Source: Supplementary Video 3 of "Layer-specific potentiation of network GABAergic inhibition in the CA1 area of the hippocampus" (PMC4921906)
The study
The authors use voltage-sensitive dye imaging in acute sagittal slices of dorsal hippocampus from adult male C57BL/6-N mice to look at inhibitory (GABAergic) activity across a whole network, in the CA1 area and its layers.

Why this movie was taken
It belongs to the basic description of the signals evoked by electrical stimulation. The slice is stained with Di-4-ANEPPS, whose fluorescence follows membrane potential. A bipolar electrode in stratum radiatum stimulates the Schaffer's collateral pathway (200 µs pulse) while NBQX (10 µM) and APV (50 µM) block AMPA/kainate and NMDA glutamate receptors. Colour overlaid on the grey slice image shows the normalised, spatially smoothed fluorescence change: green to red is depolarization, blue to purple is hyperpolarization. Signal outside a region drawn around CA1 is set to zero. Recordings are averages of 15 repeats. Frames are 2.2 ms apart; the printed clock runs from 94.6 to 330 ms. The clock time of the stimulus is not stated. Camera pixels cover about 33 x 38 µm; there is no scale bar.

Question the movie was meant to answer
With these receptors blocked, does stimulation evoke any voltage change in CA1, and if so of which sign, where and for how long?

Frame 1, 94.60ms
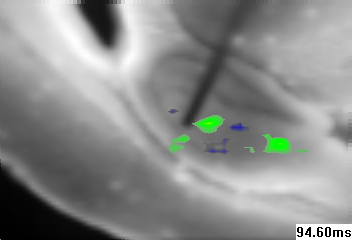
The CA1 network appears to be at rest: Di-4-ANEPPS reports only a few small, separate patches of either sign, following no layer and not radiating from the electrode. One depolarized patch lies beside the electrode tip, but another of similar strength sits farther along CA1, with weak hyperpolarized spots between them. This is probably residual noise or spontaneous fluctuation surviving 15 averages; because the stimulus time is unstated, a single frame cannot prove it precedes the pulse.

In CA1, pyramidal cell bodies form a thin layer, with basal dendrites in stratum oriens and apical dendrites crossing stratum radiatum. There, Schaffer collaterals from CA3 normally release glutamate, exciting pyramidal cells and interneurons; the interneurons then release GABA onto pyramidal somata and dendrites. The dye sums membrane potential over all these cells and processes, and glia, in each pixel.

With NBQX and APV blocking ionotropic glutamate receptors, Schaffer fibres can still fire but should barely drive their targets. The electrode in radiatum can, however, directly excite interneurons and their axons. Any lasting hyperpolarization would therefore suggest monosynaptic GABA release, through GABA-A chloride channels and possibly slower GABA-B-activated potassium channels, whereas a brief depolarization could reflect directly fired axons.

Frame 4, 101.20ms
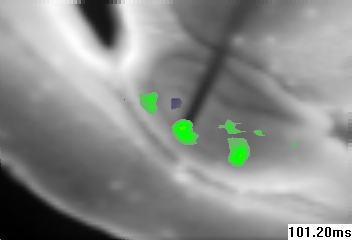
CA1 still shows no organised response. Over these 6.6 ms, small depolarized and hyperpolarized patches come and go without spreading along a layer, and tissue between the electrode tip and the cell-body side flips from weak depolarization to weak hyperpolarization within one 2.2 ms step. That is too fast for GABAergic potentials, which in pyramidal cells usually decay over tens of milliseconds because of channel kinetics and membrane capacitance. This strengthens the earlier reading of residual noise around rest.

By 101.20 ms depolarization dominates, with one patch at the electrode tip and a similar one farther along CA1. The tip is where a pulse would first fire Schaffer axons and interneuron processes directly, so an early response is possible. However, this patch is no stronger than those at 94.60 ms, and the distant one is not joined to it. A true evoked signal should grow or spread coherently from the tip in the next frames.

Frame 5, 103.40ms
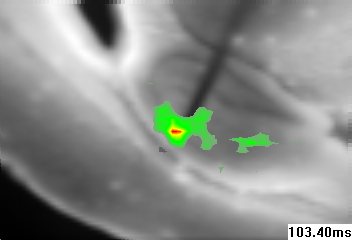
CA1 now gives its first convincing evoked response, a depolarization centred on the electrode. Within 2.2 ms the patch at the tip has strengthened to the top of the scale just beside the tip, toward the cell-body side, and has widened to both sides of the electrode. The distant patch has instead shrunk and weakened, so it still looks like background. The pulse was therefore probably delivered around now, and the tip patch at 101.20 ms may have been its onset.

With AMPA/kainate and NMDA receptors blocked, fast glutamatergic EPSPs are an unlikely source. The current has more likely opened sodium channels directly in Schaffer axons, interneuron processes and nearby pyramidal dendrites; the dye cannot separate them. Spread to both sides fits axons conducting both ways from the site, though a wide directly excited zone would look similar. No organised hyperpolarization is visible, as expected if GABA release and chloride-channel opening lag the spikes. If direct firing is the cause, this depolarization should fade within a few milliseconds.

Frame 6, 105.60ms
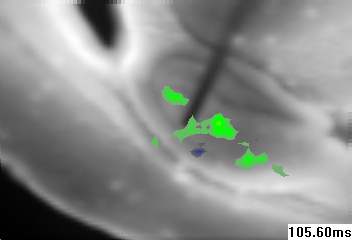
The depolarization at the electrode has largely collapsed: within 2.2 ms the tissue beside the tip falls from the top of the scale to weak depolarization. Sodium channels inactivate and potassium channels repolarize membranes in about a millisecond, so this fits brief, directly fired axons and dendrites without sustained glutamatergic excitation.

The strongest depolarization now lies farther along radiatum, on one side of the tip and joined to it by a weak bridge. Spikes travelling in Schaffer axons could produce this, but the patch is much weaker than the earlier peak, and separate patches elsewhere are nearly as strong, so propagation is unproven.

One frame alone could be a large fluctuation, but the timing argues for a real response: in another recording of this same slice on the same clock, a strong depolarization grows from the tip between 103.40 and 105.60 ms, so the pulse was probably delivered shortly before. There it keeps growing, whereas here it collapses, as expected if direct spikes occur without fast EPSPs following them. The small hyperpolarized spot between the tip and the cell-body layer resembles the earlier flicker and is not yet evidence of GABAergic inhibition. That would require hyperpolarization that widens and persists over several frames.

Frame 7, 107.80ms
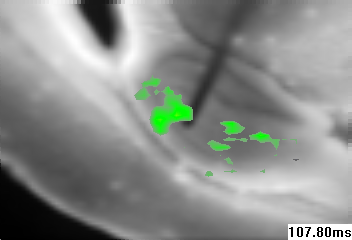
CA1 around the electrode remains depolarized about 4 ms after the peak, although the strongest site has changed sides. The radiatum patch that looked like possible propagation breaks into weaker fragments instead of advancing, while tissue on the other flank of the tip, reaching toward the cell-body layer, depolarizes to a moderate level. A single volley of Schaffer spikes leaving the tip should run outward on both sides and not reappear beside it several milliseconds later, so this weakens the propagation reading.

The hyperpolarized spot has vanished, so it was flicker and not GABAergic inhibition. Depolarization now covers nearly as much of CA1 as at 103.40 ms and no hyperpolarization is displayed. Dendritic membrane charged by the direct spikes could relax over several milliseconds and leave such a tail; a little transmission escaping the blockers, or noise added to a fading signal, would look the same. The patch that changes sides is therefore less secure than the depolarization of the whole stimulated area.

If interneuron axons were fired near 103.40 ms, GABA release should follow within milliseconds, and a true GABAergic response should then hold one sign and place over several frames.

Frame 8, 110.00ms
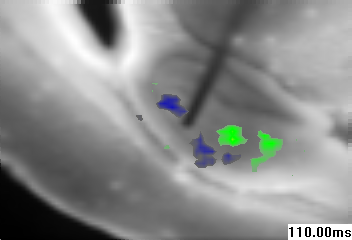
CA1 around the electrode may now be turning from depolarization to inhibition, since weak hyperpolarization appears on both sides of the tip. Tissue beside the tip swings from moderate depolarization to weak hyperpolarization in 2.2 ms, and further hyperpolarized spots form across the tip, toward the cell-body layer. They come about 7 ms after the depolarization at 103.40 ms. GABA-A channels could hyperpolarize dendrites within a few milliseconds of direct interneuron firing, so this could be an IPSP beginning. However, the spots are small and separate, and only somewhat larger in total than the earlier flicker, so a fluctuation is not excluded.

Two depolarized patches farther along radiatum persist in roughly the same places and enlarge slightly. That is steadier than most earlier patches, but two frames do not show sustained depolarization, and neither patch connects to the tip. The overall bias toward depolarization at 107.80 ms has gone, so it was not a lasting shift. Inhibition would have to make the hyperpolarized spots merge and deepen over the next frames.

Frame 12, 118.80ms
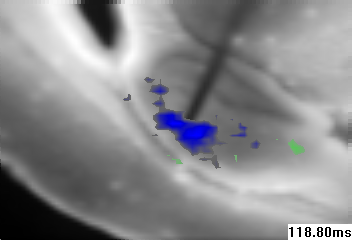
CA1 now begins a sustained hyperpolarization around the stimulated site, probably the start of GABAergic inhibition. The weak spots flanking the tip at 110.00 ms are still there at 112.20 ms. By 114.40 ms radiatum just beyond the tip is hyperpolarized too, and over the next two frames one zone joins the two sides, deepens and elongates roughly parallel to the cell-body layer. Holding sign and place across three frames separates it from the depolarized patches farther along, which keep changing shape and mostly vanish by 118.80 ms. The 110.00 ms spots were therefore probably its onset.

With ionotropic glutamate receptors blocked, the likely source is GABA from directly fired interneurons, opening GABA-A chloride channels on pyramidal dendrites; GABA-B currents usually rise more slowly. In other mouse slices, radiatum stimulation under APV and CNQX likewise gave hyperpolarizing dye signals in the cell-body and oriens layers, attributed to directly fired interneurons (PMC4271495). An afterhyperpolarization of directly fired membranes remains possible. If the 103.40 ms peak marks the firing, the first spots follow by about 7 ms and the signal is still growing at 15 ms, which suits monosynaptic inhibition of capacitive dendrites, with the earlier depolarization probably masking its first milliseconds.

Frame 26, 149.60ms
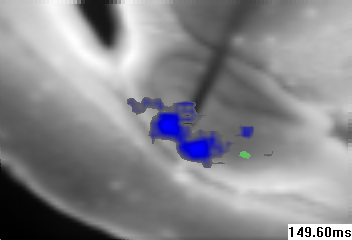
CA1 holds its hyperpolarization around the stimulated site for another 31 ms and slowly deepens it, so this is a sustained response and not a passing fluctuation. The zone splits at the tip, rejoins and varies in depth, but never disappears or travels progressively along CA1. Averaged over the inhibited tissue, the displayed signal is about a fifth stronger in the last 10 ms of this interval than over the first 20 ms, and at 149.60 ms it has two deep centres in radiatum on the cell-body side of the tip. Their apparent shift toward the pyramidal layer is within earlier variation, so it need not mean that somatic inhibition is taking over.

The localization fits GABA released from the arbors of directly fired interneurons, acting mainly on nearby pyramidal dendrites. A build-up this slow exceeds what fast GABA-A channels alone would give; neurogliaform-type interneurons evoke GABA-A IPSPs that rise over about 25 ms (PMC9540908), and a slow GABA-B potassium current could add to them. A potassium afterhyperpolarization is not excluded without a GABA-receptor blocker. The small depolarized patches farther along shift and resize, so they show no matching organised response.

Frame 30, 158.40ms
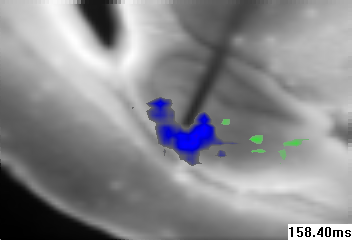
CA1 stays hyperpolarized around the stimulation site, now more than 40 ms after the response took hold, with no sustained decay. The zone deepens just beyond the tip at 154.00 ms, shrinks and weakens at 156.20 ms, then recovers by 158.40 ms. Summed dendritic potentials should not lose and regain that much in 4.4 ms when membrane capacitance smooths them, so these swings are probably noise on a steadier inhibition.

The two deep centres at 149.60 ms have merged into one beside the tip, so they were probably not separate inhibitory domains. What endures is hyperpolarized radiatum hugging the electrode, which fits GABA released locally from directly fired interneurons. GABA-A current with slow synaptic or membrane decay could hold this plateau; in other recordings GABA-B currents peak later, often beyond 100 ms, so their contribution should become clearer if the response outlasts that. The depolarized patches farther along CA1 remain small, scattered and shifting.

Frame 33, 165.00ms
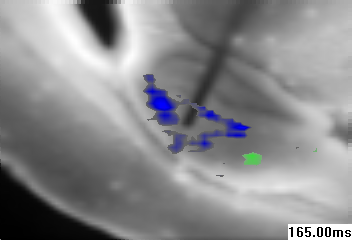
CA1 is still hyperpolarized around the electrode about 50 ms after inhibition took hold, and a sudden thinning at the end of this interval does not yet mean decay. The hyperpolarization first deepens in radiatum on one flank of the tip at 160.60 ms, then forms a broad, strong zone across the tip at 162.80 ms, as strong as at any time so far apart from 154.00 ms. By 165.00 ms it has broken into thinner pieces around a gap at the tip itself.

Pyramidal dendrites are unlikely to repolarize that far in 2.2 ms through GABA-A channel closure alone, so the gap is probably noise lifting a shallower hyperpolarization below the display threshold. Local loss of inhibition at the tip is a weaker explanation. The dip at 156.20 ms recovered within one frame, so only continued fragmentation would establish decay.

If decay follows, it would suit GABA-A inhibition lasting tens of milliseconds. Nothing yet shows a growing, slower GABA-B component, though one could be hidden in this noise. Depolarized patches farther along CA1 still change place without organising.

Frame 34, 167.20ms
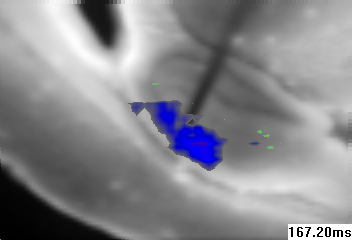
CA1 inhibition has not collapsed: the hyperpolarization rejoins into one zone and deepens just beyond the electrode tip, on the cell-body side, where its centre is among the most negative sites so far. The fragmentation at 165.00 ms lasted a single frame.

Pyramidal dendrites could hardly lose and regain this much inhibition in 2.2 ms, so the new peak is probably noise on a steadier potential too, and does not show a fresh burst of GABA release or a growing GABA-B current. The thin hyperpolarized arm farther along radiatum disappears at the same time, so that outer edge was weakly supported.

What persists, more than 50 ms after onset, is inhibition close to the tip, still consistent with slow GABAergic decay in locally contacted dendrites. The larger depolarized patch farther along CA1 is gone, leaving specks, as expected of background.

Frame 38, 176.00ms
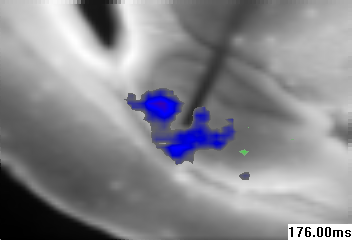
CA1 stays inhibited around the electrode about 60 ms after the hyperpolarization took hold, with neither decay nor steady growth. Inhibition weakens beyond the tip at 169.40 ms, deepens there again at 173.80 ms, and by 176.00 ms is strongest in radiatum on one flank of the tip instead. Because membrane capacitance smooths dendritic potentials, this switch is probably noise on a shared plateau, not GABA release moving between sites.

Both the flank and the tissue beyond the tip stay hyperpolarized in every frame, so they are the most secure part of the response. Farther along radiatum on the opposite side, a thin hyperpolarized arm gives way to depolarized patches within 2.2 ms, and these largely fade by the next frame; that tissue shows no stable inhibition.

Such confinement still fits local interneuron arbors acting on nearby dendrites. Slow GABA-A decay could explain the plateau, while a GABA-B contribution remains neither shown nor excluded.

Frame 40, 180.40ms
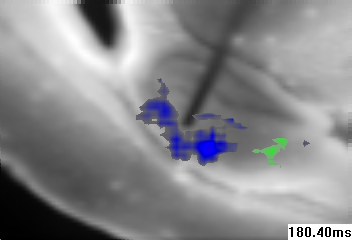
CA1 stays inhibited around the electrode about 65 ms after the hyperpolarization took hold. The inhibited zone narrows and weakens beyond the tip at 178.20 ms, then regains depth there by 180.40 ms, with its strongest point now toward the cell-body layer on the opposite side from the fading flank. Dendrites under GABAergic inhibition should change more gradually, so this exchange again looks like noise on one shared plateau, not decay at one site and new GABA release at another.

The hyperpolarization still links both sides of the tip, as expected if directly fired interneurons contact a local band of pyramidal dendrites. The thin strips farther out come and go, so they do not show inhibition spreading. A depolarized patch farther along radiatum enlarges within 2.2 ms but matches earlier transient patches. Slow GABA-A decay remains sufficient to explain the plateau; no separate GABA-B phase is apparent.

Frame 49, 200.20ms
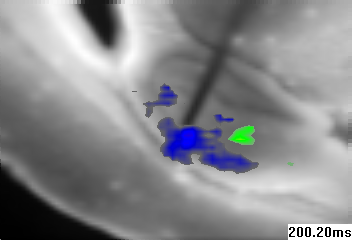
CA1 remains inhibited around the electrode about 85 ms after the hyperpolarization took hold, but on average the inhibition has begun to weaken. Inhibition thins at 187.00 ms and again, more clearly, at 193.60 ms, and although it returns on both sides of the tip by 195.80 ms, the displayed signal averaged over this interval is about a fifth below that of the preceding 40 ms. By 200.20 ms it is deepest just beyond the tip, with a band running along the cell-body side of radiatum. The flank that was fading at 180.40 ms regains strength more than once before weakening again, so the loss is gradual and buried in noise.

A plateau this long does not by itself require GABA-B receptors. In CA1 pyramidal cells, radiatum stimulation with AMPA and NMDA receptors blocked gave GABA-A currents decaying over about 70 ms near rest, under conditions that may have slowed them (PMC2814005). Neurogliaform and ivy cells could prolong the response further through slow GABA-A and GABA-B currents, but the dye cannot separate these.

The stronger depolarized patch farther along radiatum occupies tissue that was partly hyperpolarized at 191.40 ms, so it is probably fluctuation and not rebound excitation.

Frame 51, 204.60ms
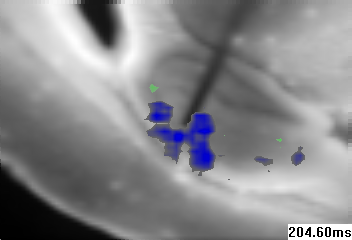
CA1 remains inhibited around the electrode about 90 ms after the hyperpolarization took hold. At 202.40 ms inhibition just beyond the tip shrinks to a small weak bridge, leaving stronger pieces in radiatum on one flank and toward the cell-body layer on the other. By 204.60 ms a compact zone joins both sides of the tip again. Dendrites held by slow GABA-A or GABA-B conductance should not lose and regain this much within 4.4 ms, so noise is probably pushing parts of a modest hyperpolarization across the display threshold.

The recovered zone is somewhat shallower at the tip than at 200.20 ms, and the band along the cell-body side of radiatum is shorter. Single dips have reversed before, but this fits the gradual weakening that has been under way over the last 20 ms.

The strong depolarized patch farther along radiatum vanishes within one frame, which supports fluctuation over rebound excitation; weak hyperpolarized spots farther out do not show that inhibition has spread.

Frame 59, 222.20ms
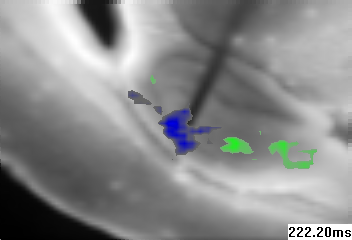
CA1 inhibition is clearly decaying about 110 ms after the hyperpolarization took hold. Averaged over the stimulated tissue, the displayed signal is still over half its plateau strength at 211.20 and 213.40 ms, then falls below half by 217.80 ms and to about a quarter at 220.00 ms. On the flank where the depolarized patches recur the loss is less regular: hyperpolarization is strong at 211.20 ms, shrinks through 215.60 ms, flares once at 217.80 ms and is faint by 220.00 ms. By 222.20 ms it recovers only beside the tip and toward the cell-body layer. This loss runs over several frames and both sides of the tip, unlike the one-frame dips that reversed earlier.

As GABA-activated conductances close, dendrites at the edge of the interneuron arbors, where inhibition is probably weakest, would fall below the display threshold first. Slow GABA-A or GABA-B current could sustain the remaining core. A GABA-B component peaking at this latency might have deepened the response, and none is visible, though it could be masked by GABA-A decay.

The depolarized patches on the receding side change place within 2.2 ms, so they do not establish rebound excitation.

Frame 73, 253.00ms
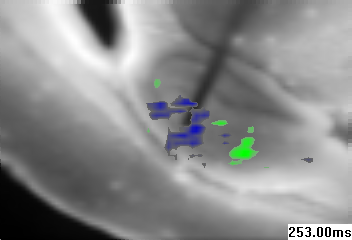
CA1 stays inhibited around the electrode about 140 ms after the hyperpolarization took hold, but only weakly: the displayed signal averages about a third of its plateau strength through this interval, over less than half the area. The decay seen by 222.20 ms has not been undone, although single frames swing widely. Inhibition is patchy at 226.60 ms, becomes a broad band beside and beyond the tip at 237.60 ms, and is deepest at 242.00 ms on the flank that had receded. By 248.60 ms it has broken up; it broadens again at 250.80 ms, and at 253.00 ms shallow pieces surround a gap at the tip.

A temporary strengthening would come at a latency suited to GABA-B receptors, whose G proteins open potassium channels slowly. However, the average does not rise: the deepest site moves within a few milliseconds while neighbouring frames stay weak, so the peaks at 237.60 and 242.00 ms are probably noise on a small remaining hyperpolarization. Its slow tail could be the end of a GABA-A response or a small GABA-B current; the dye cannot tell them apart.

The depolarized patch farther along radiatum appears within one frame, so it is probably fluctuation and not rebound.

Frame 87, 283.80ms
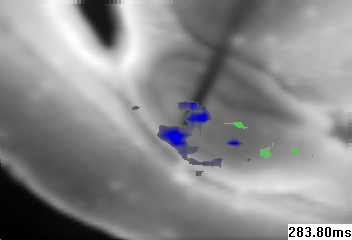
CA1 keeps only a weak remnant of its hyperpolarization about 170 ms after it took hold, with little further decay across this interval. The displayed signal averages somewhat over a quarter of its plateau strength, about as in the preceding 30 ms. Small deep zones form beyond the tip at 257.40 ms and again at 268.40 ms. Hyperpolarization is sparse at 270.60 ms and almost absent near the tip at 279.40 ms, the nearest to complete loss since the response began, before a broad zone returns at 281.60 ms and breaks into pieces beside the tip and toward the cell-body layer by 283.80 ms.

Dendrites could not plausibly lose and regain true inhibition that fast, so a weak average potential is probably crossing the threshold through noise. A slow tail fits the last GABA-activated channels closing; in other CA1 recordings GABA-B potassium currents last this long, and slow GABA-A currents can too, so the dye does not identify the receptor.

The depolarized area farther along radiatum is large at 257.40 ms, almost gone at 259.60 ms, present again at 264.00 ms and gone at 268.40 ms. It flickers and is not a sustained rebound excitation.

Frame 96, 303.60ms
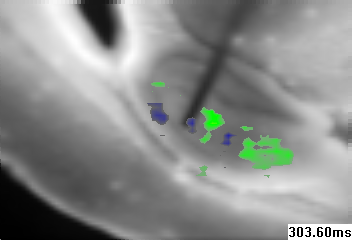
CA1 keeps its weak remnant of inhibition near the electrode until at least 301.40 ms, about 185 ms after it took hold, then shows almost none at 303.60 ms. Before that drop, hyperpolarization moves between the flank, the tip and radiatum toward the cell-body layer, with stronger pieces at 290.40 and 297.00 ms and a broad zone at 301.40 ms. On average it is no stronger than in the preceding 30 ms and about a third of the plateau, so these pieces are peaks of noise on a slow tail and not renewed inhibition.

Closing GABA-A or GABA-B-activated potassium channels could not repolarize dendrites this far in 2.2 ms. Depolarized patches also enlarge farther along radiatum and appear beside the tip in the same step, so a shared positive fluctuation is probably adding to a weakened inhibition. Rebound driven by HCN or T-type calcium channels is possible, but would probably build more gradually from the inhibited zone, whereas the largest patch lies outside it. Only continued absence of hyperpolarization would show that inhibition has ended.

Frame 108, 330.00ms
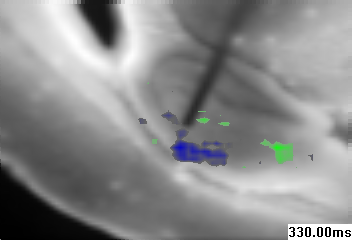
CA1 inhibition has faded to a residue of about a tenth of its plateau strength, without clearly ending, about 215 ms after it took hold. Hyperpolarization is almost absent at 303.60 and 305.80 ms, returns beside the tip and on one flank at 308.00 ms, and from 310.20 to 327.80 ms is mostly small pieces, the longest weak stretch since onset, as expected if GABA-activated conductances are closing. These pieces still appear around the tip several times more often than elsewhere in CA1, and at 330.00 ms a band rejoins toward the cell-body layer, so pyramidal dendrites probably remain slightly hyperpolarized.

Depolarization recurs on one side of the tip, but that tissue is hyperpolarized at 312.40 ms, so sustained rebound is unsupported. Patches farther along CA1 are only slightly more frequent than before the response, which slow baseline drift could explain.

Overall, with ionotropic glutamate receptors blocked, stimulation evokes a depolarization of a few milliseconds at the electrode, then a local hyperpolarization that stays above half strength for about 100 ms and fades over some 200 ms. Directly released GABA acting on GABA-A receptors could explain this; a GABA-B contribution is possible, and only receptor antagonists could confirm either.

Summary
In CA1, interneurons release GABA onto pyramidal cells, usually under excitation from Schaffer collaterals. With ionotropic glutamate receptors blocked, the electrode must fire interneurons or their axons directly. From 94.60 to 101.20 ms Di-4-ANEPPS mostly reports scattered fluctuations. At 103.40 ms a depolarization at the tip reaches the top of the scale, the only time in the movie, and collapses within one frame, leaving a weaker tail to 107.80 ms: probably directly fired axons and dendrites. Weak hyperpolarization flanks the tip at 110.00 ms and joins into one zone by 118.80 ms. It deepens slowly to a plateau from about 140 to 180 ms, around the stimulated radiatum and toward the cell-body layer, then declines, passing half strength near 218 ms. A tail of about a third of the plateau lasts to 301.40 ms, and about a tenth remains to 330.00 ms. Dips and peaks of one frame, as at 165.00, 242.00 and 279.40 ms, are too fast for dendrites, so noise rides on this slower potential. Pyramidal dendrites inhibited through GABA-A and perhaps GABA-B receptors best explain it, although the movie identifies neither cell type nor receptor.

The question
Yes: stimulation evokes a brief depolarization at the electrode, then a much longer hyperpolarization of CA1 in stratum radiatum, extending toward the cell-body layer. The steadily inhibited zone is about 0.7 mm along CA1 and 0.35 mm across; assignment to exact layers is approximate. Hyperpolarization begins near 110 ms, stays above half its plateau strength for about 100 ms and lasts some 200 ms, but 330.00 ms still shows a residue, so no end is seen. The stimulus time is not stated; another recording of the same slice on the same clock shows strong depolarization growing from the tip between 103.40 and 105.60 ms, which places the pulse shortly before and the inhibition several milliseconds after it. These strengths are averages of the displayed signal, whose smallest values are hidden. A GABAergic origin is inferred, because no GABA-receptor blocker is applied here.

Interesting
The hyperpolarization is slow, yet GABA-A receptors may suffice. From 176 ms it declines with a time constant of roughly 70 ms, like dye signals after radiatum stimulation in APV and CNQX in other mouse slices (about 72 to 79 ms in the cell-body and oriens layers, PMC4271495) and locally evoked GABA-A currents near rest (70 ms, PMC2814005). Neurogliaform cells can lengthen IPSPs further through GABA-B receptors (PMC9540908), which might explain the tail. I am fairly confident of the time course, but not of the mechanism. Gabazine and CGP 55845, applied separately and then together, would divide the components; any remainder would suggest an afterhyperpolarization.

Inhibition stays near the electrode, without sustained spread along CA1. Directly fired interneurons may have local arbors, or distant inhibition may fall below threshold. I am confident of the confinement of the detectable signal only. Moving the electrode, varying stimulus strength and patching pyramidal cells at increasing distances would test this.

The response is hyperpolarizing, although GABA-A currents can be shunting or depolarizing in some neurons. Chloride reversal probably lies below rest in these dendrites, unless potassium current dominates. My confidence is moderate to low. Gramicidin perforated-patch recordings, and imaging with GABA-B receptors blocked before and after KCC2 inhibition, would test it.

